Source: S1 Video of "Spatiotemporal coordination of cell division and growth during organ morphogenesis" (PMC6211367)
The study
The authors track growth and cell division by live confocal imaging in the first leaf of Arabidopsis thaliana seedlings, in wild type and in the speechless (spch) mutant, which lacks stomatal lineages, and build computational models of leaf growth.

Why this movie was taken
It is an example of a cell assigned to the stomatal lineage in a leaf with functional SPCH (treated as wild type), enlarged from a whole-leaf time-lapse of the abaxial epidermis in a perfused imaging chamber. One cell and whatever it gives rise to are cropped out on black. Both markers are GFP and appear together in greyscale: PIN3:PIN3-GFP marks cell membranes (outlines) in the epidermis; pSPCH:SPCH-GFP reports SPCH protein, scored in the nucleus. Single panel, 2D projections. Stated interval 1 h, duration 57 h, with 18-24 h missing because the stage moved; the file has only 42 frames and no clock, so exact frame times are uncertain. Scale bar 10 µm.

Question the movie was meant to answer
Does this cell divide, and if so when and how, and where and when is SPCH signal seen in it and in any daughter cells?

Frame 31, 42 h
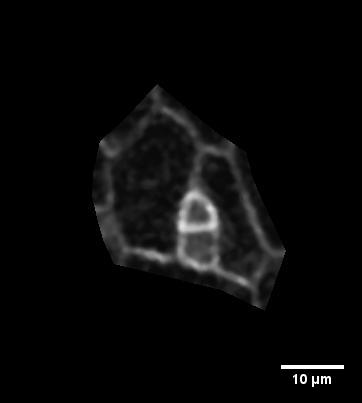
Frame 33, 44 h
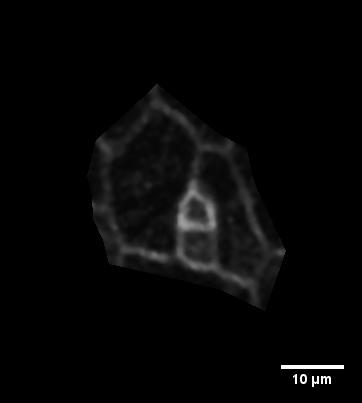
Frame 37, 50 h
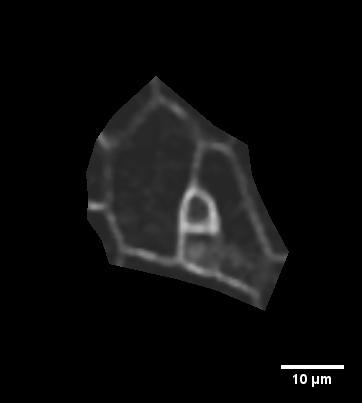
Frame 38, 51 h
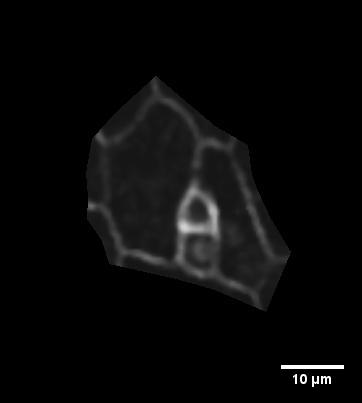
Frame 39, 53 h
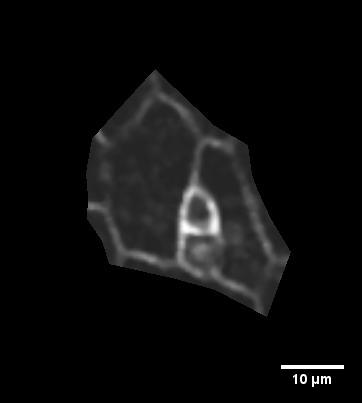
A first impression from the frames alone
PIN3-GFP builds up around one daughter of the meristemoid only. Frames: after the third-division wall is resolved, the membrane around the tip cell becomes the strongest in the clone. It rises from about 2 to 3.5 times the larger sister's outer wall (earlier notes), while the basal daughter's other walls do not follow. The enrichment survives frames in which everything dims or brightens together. The meristemoid showed similar enrichment after its own birth (frames 12-19), but the products of the first division did not, so youth of the cell does not explain it alone. Known: PIN3 is an auxin exporter, and auxin levels are reported to change as stomatal-lineage cells move from division to commitment. Inference: PIN3 may mark the cell nearing commitment and lower its auxin, or the neighbours' membranes may carry the extra PIN3. The background treats PIN3 only as an outline marker.

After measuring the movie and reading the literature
Auxin exporter builds up around one daughter cell
In one stomatal-lineage clone, the outline of the smaller daughter of a dividing precursor becomes brighter with the auxin exporter PIN3 while that cell loses the SPEECHLESS protein, which resembles published PIN3 build-up in precursors about to become stomata, but the sister's outline is not uniformly plain and the cause is untested.

What could not be tested comes first. There is no neutral membrane marker, 3D stack, fate marker, auxin sensor or second stomatal-lineage clone, so everything below rests on one division in one clone, and cause is not shown.

The third division splits a meristemoid into a small tip cell and a larger basal cell. The tip cell's outline does become bright. Relative to three ordinary walls of the same clone, its outer walls rise from 2.3 to 2.9 times and the wall between the sisters from 2.5 to 3.4 times, independently of overall brightness. The basal right wall stays ordinary and the basal bottom wall falls from 2.3 to 1.8 times.

The statement that only the tip is enriched is too clean. The basal left wall rises from 1.8 to 2.5 times and slightly exceeds the tip's left wall in the last two frames. The basal bottom wall begins as bright as the tip. The size of the effect depends on the reference: against the larger sister's lower outer wall the rise is only 1.3 to 1.8 times. The tip-to-basal side-wall ratio has no net trend. A brighter tip is therefore supported; a steadily growing difference on every wall is not.

SPCH is similar in both daughters at first, then fades from the tip and persists in the basal nucleus. As tip signal falls, the tip outline rises (rho -0.69), but both also change with time. The first division, in the one frame measured, showed no enriched wall. The non-stomatal division in S2 Video lacks a one-sided ring, though its upper daughter is 1.13 to 1.29 times brighter and its new wall 1.4 to 1.7 times.

Whose membrane carries the signal is an inference. The sisters share their right neighbour, and the tip's right wall is brighter in 15 of 15 frames; on the left this fails by the end. Depth or crowding in a tiny cell remains possible.

The source paper uses PIN3 only as an outline marker, and the figures built from this leaf plot growth and area, not PIN3. The biology is established: a review I opened says PIN3 accumulates in late meristemoids becoming guard mother cells, citing Le et al. 2014; others report preferential PIN3 expression in stomatal precursors and auxin depletion as essential for this switch. I could not open Le et al. The reader's inference is plausible and essentially known. The remainder is a single worked example in which PIN3 rises as SPCH fades, in a cell whose later fate is not seen.

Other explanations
1) Membrane depth, tilt or crowding in a small cell seen in projection, about 0.2. For: tip is the smallest cell, no neutral marker, wall FWHM 12 px v 8-9 px for an ordinary wall (but 11-11.5 px for the dim basal right wall), a check. Against: dark tip interior (14-20) inside bright walls. 2) Neighbours' membranes contribute, about 0.07. For: the basal left wall brightens too, so the left neighbour, the basal cell itself, or spread from the tip may add signal. Against: the right-hand comparison and the tip/basal wall, which touches neither neighbour and rises to 3.36R. 3) New membrane alone, about 0.05. For: S2's new wall is 1.4-1.7x outer walls. Against: old outer tip walls brighten too; first-division wall not enriched. 4) Display scaling or focus alone, about 0.03: tip ratio does not follow brightness, but the basal left ratio does. 5) Identity reversed (scored separately, about 0.25): the basal cell keeps SPCH, as the paper expects of the continuing amplifying cell, so tip could be the SPCH-negative sister. Against: it is the smaller, PIN3-rich cell.

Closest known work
Nearest opened: PMC8324025 (passages read; Torii 2021 review): 'PIN3 accumulates in late meristemoids transitioning to GMCs (Le et al., 2014)', timely auxin efflux from GMCs is needed for stomatal differentiation, GMC has the lowest auxin response (Grones et al. 2020). Same: PIN3 rise in the precursor nearing commitment and its auxin meaning. Differs: the passages give no per-wall time course with SPCH in both sisters. PMC4673497 (passages read): 'preferential expression of PIN3 in stomatal precursors'. PMC4066587 (read): auxin depletion essential for the meristemoid-to-GMC switch. PMC8748900 (read): PIN3-GFP evenness in stomatal lineage membranes, not level between sisters. Le et al. 2014 and Grones et al. 2020 were not found in the collection and not opened; they may hold the same time course. Left as possibly new: only the hour-scale association of PIN3 rise with SPCH loss in one sister.

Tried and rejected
Straight-line wall sampling drifted off the reference wall and inflated tip ratios to 4-6x; replaced by traced paths. Earlier statements withdrawn after a check: that each tip wall beats both basal side walls in 15/15 frames (left is 13/15; 15/15 holds only for the tip mean), that the shared wall is always brightest (8/15), and that the basal bottom wall needed only an eye check (it starts as bright as the tip). Global brightness and saturation rejected as causes of the tip ratio.

